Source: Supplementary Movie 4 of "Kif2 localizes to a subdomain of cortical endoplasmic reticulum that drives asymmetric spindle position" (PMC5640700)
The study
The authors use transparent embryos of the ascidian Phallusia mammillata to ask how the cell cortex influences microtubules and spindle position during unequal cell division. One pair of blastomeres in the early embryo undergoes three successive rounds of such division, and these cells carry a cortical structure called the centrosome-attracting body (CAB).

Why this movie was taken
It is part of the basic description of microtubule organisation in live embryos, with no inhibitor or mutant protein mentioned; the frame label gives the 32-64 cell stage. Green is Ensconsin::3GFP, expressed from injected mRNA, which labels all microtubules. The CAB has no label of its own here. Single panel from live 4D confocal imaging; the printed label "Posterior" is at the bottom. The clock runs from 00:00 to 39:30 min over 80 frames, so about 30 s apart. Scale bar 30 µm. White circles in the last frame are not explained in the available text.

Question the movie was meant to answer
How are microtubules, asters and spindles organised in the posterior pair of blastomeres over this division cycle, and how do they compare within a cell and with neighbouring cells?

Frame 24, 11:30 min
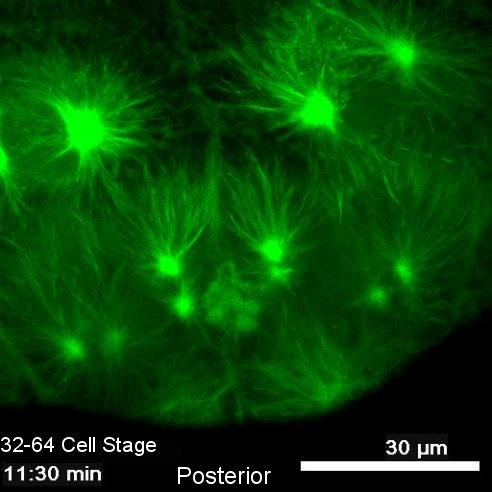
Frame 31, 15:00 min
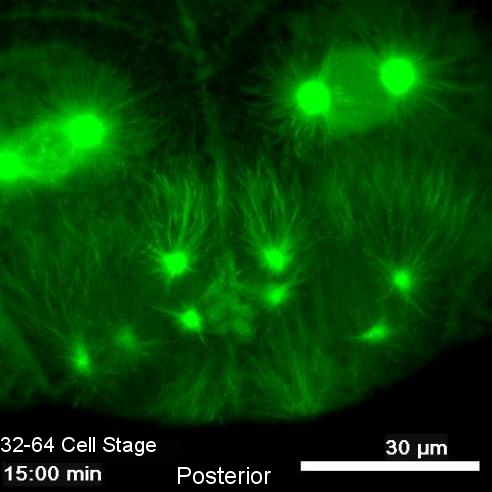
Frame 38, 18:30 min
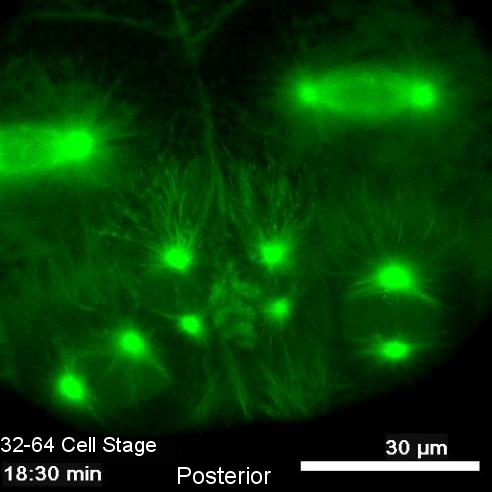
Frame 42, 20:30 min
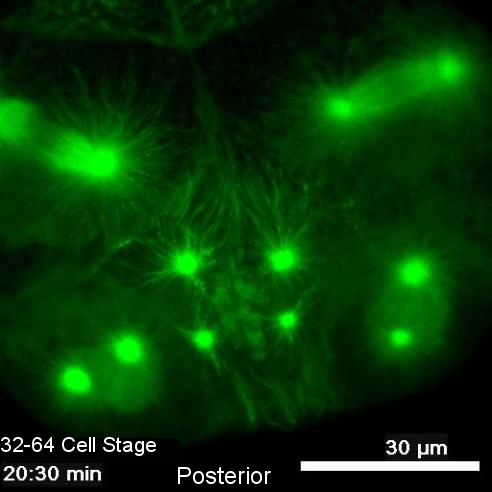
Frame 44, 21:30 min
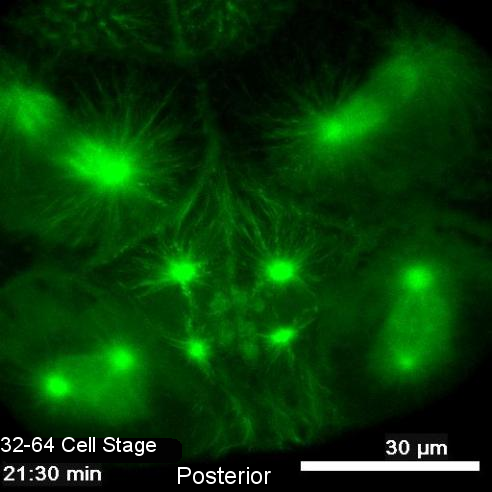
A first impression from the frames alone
The larger prophase aster becomes the smaller, patch-side aster at mitotic entry. Seen in the frames: from about 11:30 to 23:30 the anterior aster carries the long fan and its posterior partner is small. By 26:30 the two are closer in size. At 28:00-29:00 the pole abutting the patch is the smaller focus and the other is larger, on both sides of the embryo. Established: one spindle pole ends near the CAB in these divisions. Inference: local surroundings, rather than fixed centrosome strength, may set aster size. The posterior aster seems to grow before the anterior pole touches the patch, so suppression at the CAB may explain only part of the reversal. Tilt out of the section could exaggerate it.

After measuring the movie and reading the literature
Larger star of microtubules ends up smaller
In both rear cells of one sea squirt embryo, the microtubule star that looks larger before division moves against a specialised patch of cell edge and becomes the smaller one as division begins; the paper's own movie legend already says that this pole moves to the patch and that its star shrinks.

No volume data, CAB perturbation or embryo without extra Kif2 was available at this stage, so what follows describes one optical section of one embryo.

The posterior-most B6.3 cells of the 32-cell Phallusia embryo flank a granular patch. The supplementary legend identifies it as the CAB, labelled with co-injected Kif2::Venus. Contrary to the background given, the CAB is therefore marked, and the embryo carries extra tagged Kif2, a microtubule depolymerase.

The observation holds in 2 of 2 cells. Through prophase the anterior centrosome has the broad, long-fibred aster. Tracking shows no exchange of identities. The clipped bright area of anterior and posterior asters is 162 and 48 pixels on the left and 122 and 32 on the right at frame 48, and 149 and 175, and 45 and 196, at frame 57. The order changes between about 26:30 and 28:00, shortly before nuclear signal rises. Later the right CAB-side pole has about half its partner's signal.

Several measurements weaken this. The clipped core integral never shows the left anterior aster as clearly larger during most of prophase. The posterior asters fluctuate and were already 121 and 68 pixels at frame 36; they exceed earlier values clearly only from frame 54, about when the anterior foci abut the CAB by eye. On the right the anterior aster loses area at the same time. The reader's suggestion that the posterior aster grows before contact is thus not established. The CAB also brightens over these frames, which may mean a change of focus.

Other movies do not strengthen it: at the 8-cell stage 1 of 2 cells switches order and its mirror partner starts with the opposite order; at the 16-cell stage 0 of 2 reverse. The authors acknowledged focus problems there.

The biology is largely the paper's own. Its Movie 4 legend states that the upper pole approaches the CAB and that CAB-side asters become progressively smaller. Similar gamma-tubulin at both poles, and loss of asymmetry with dominant-negative Kif2 or taxol at the 8-cell stage, argue for local control over fixed centrosome strength. This movie is compatible with that cause but does not test it. What I did not find stated is that the aster which becomes small had been the larger. Searches found no such report, but the older ascidian papers were not available. I rate this as a visible pattern, mostly already described, with a small and weakly measured addition.

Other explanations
1. Focus or tilt makes much of the size change (25% as main cause, 50% as contributor). For: patch brightens 98 to 177 as P enlarges; Movie 2 mirror cells show opposite prophase order and Movie 3 no reversal; authors admitted not all 16-cell asters were in focus. Against: same direction in 2 of 2 cells; late A/P near 0.5 on the right agrees with the smaller CAB-side aster in Fig. 1a.
2. Intrinsic centrosome difference such as age (5%). Against: fixed strength does not predict a change of order; gamma-tubulin alike at both poles. No age marker, so not tested.
3. Tracking confusion (<3%). Against: a check overlay.
4. Extra Kif2::Venus exaggerates shrinkage (25% as contributor). For: Kif2 overexpression shortens microtubules. Against as sole cause: Movies 2 and 3, whose legends list only Ens::3GFP, are described as asymmetric. Not tested.
5. Suppression at the CAB alone, with no separate growth of P (15%). For: right A falls as P rises. Against: left A clipped area is steady at 149-170 at frames 53-57 while P goes from 125 to 175.

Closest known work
Nearest, opened: PMC5640700 (source): same movie, same upper pole, same shrinkage at the CAB. What is left as new is only the earlier larger bright area of that aster and the timing of the crossing, in 2 cells of one embryo. PMC8691831 (opened, passages): Phallusia 4-cell stage unequal division, cites aster asymmetry from the source; no prophase reversal in the passages read. PMC5319837 (not opened, abstract): ascidian spindle alignment, unequal cleavages as exception. PMC11252449 (not opened, abstract): centrosome age gives mild spindle asymmetry in human cells; intrinsic mechanism. PMC5235350 (not opened, abstract): kinesin-13 Klp10A in fly male germline stem cells; related motor family, other setting. Searches at checks showed no report of the swap in titles or openings. Refs 33-35 of the source were not found or read, so prior description there is not excluded.

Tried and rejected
Core integral within 9 px: clipped, A/P near or below 1 in prophase; not used early, but reported as counter-evidence. Connected area >180: merges with patch or partner at frames 21 and 56-58. Half-disc: direction only, since left values jump at frames 47-48. Automatic left track failed at frame 59 and was re-seeded. Claim withdrawn on re-check: that the posterior aster clearly grows before CAB contact; the frame-48 baseline is a low point and P was nearly as large at frame 36. Claim withdrawn: that the right anterior aster falls only at 57-58; half-disc area falls from 54. Movie 2 detections include the printed label and miss some poles. First script failed on import. Not run: measured neighbour-cell control, measured distance to the patch, z-stack test.

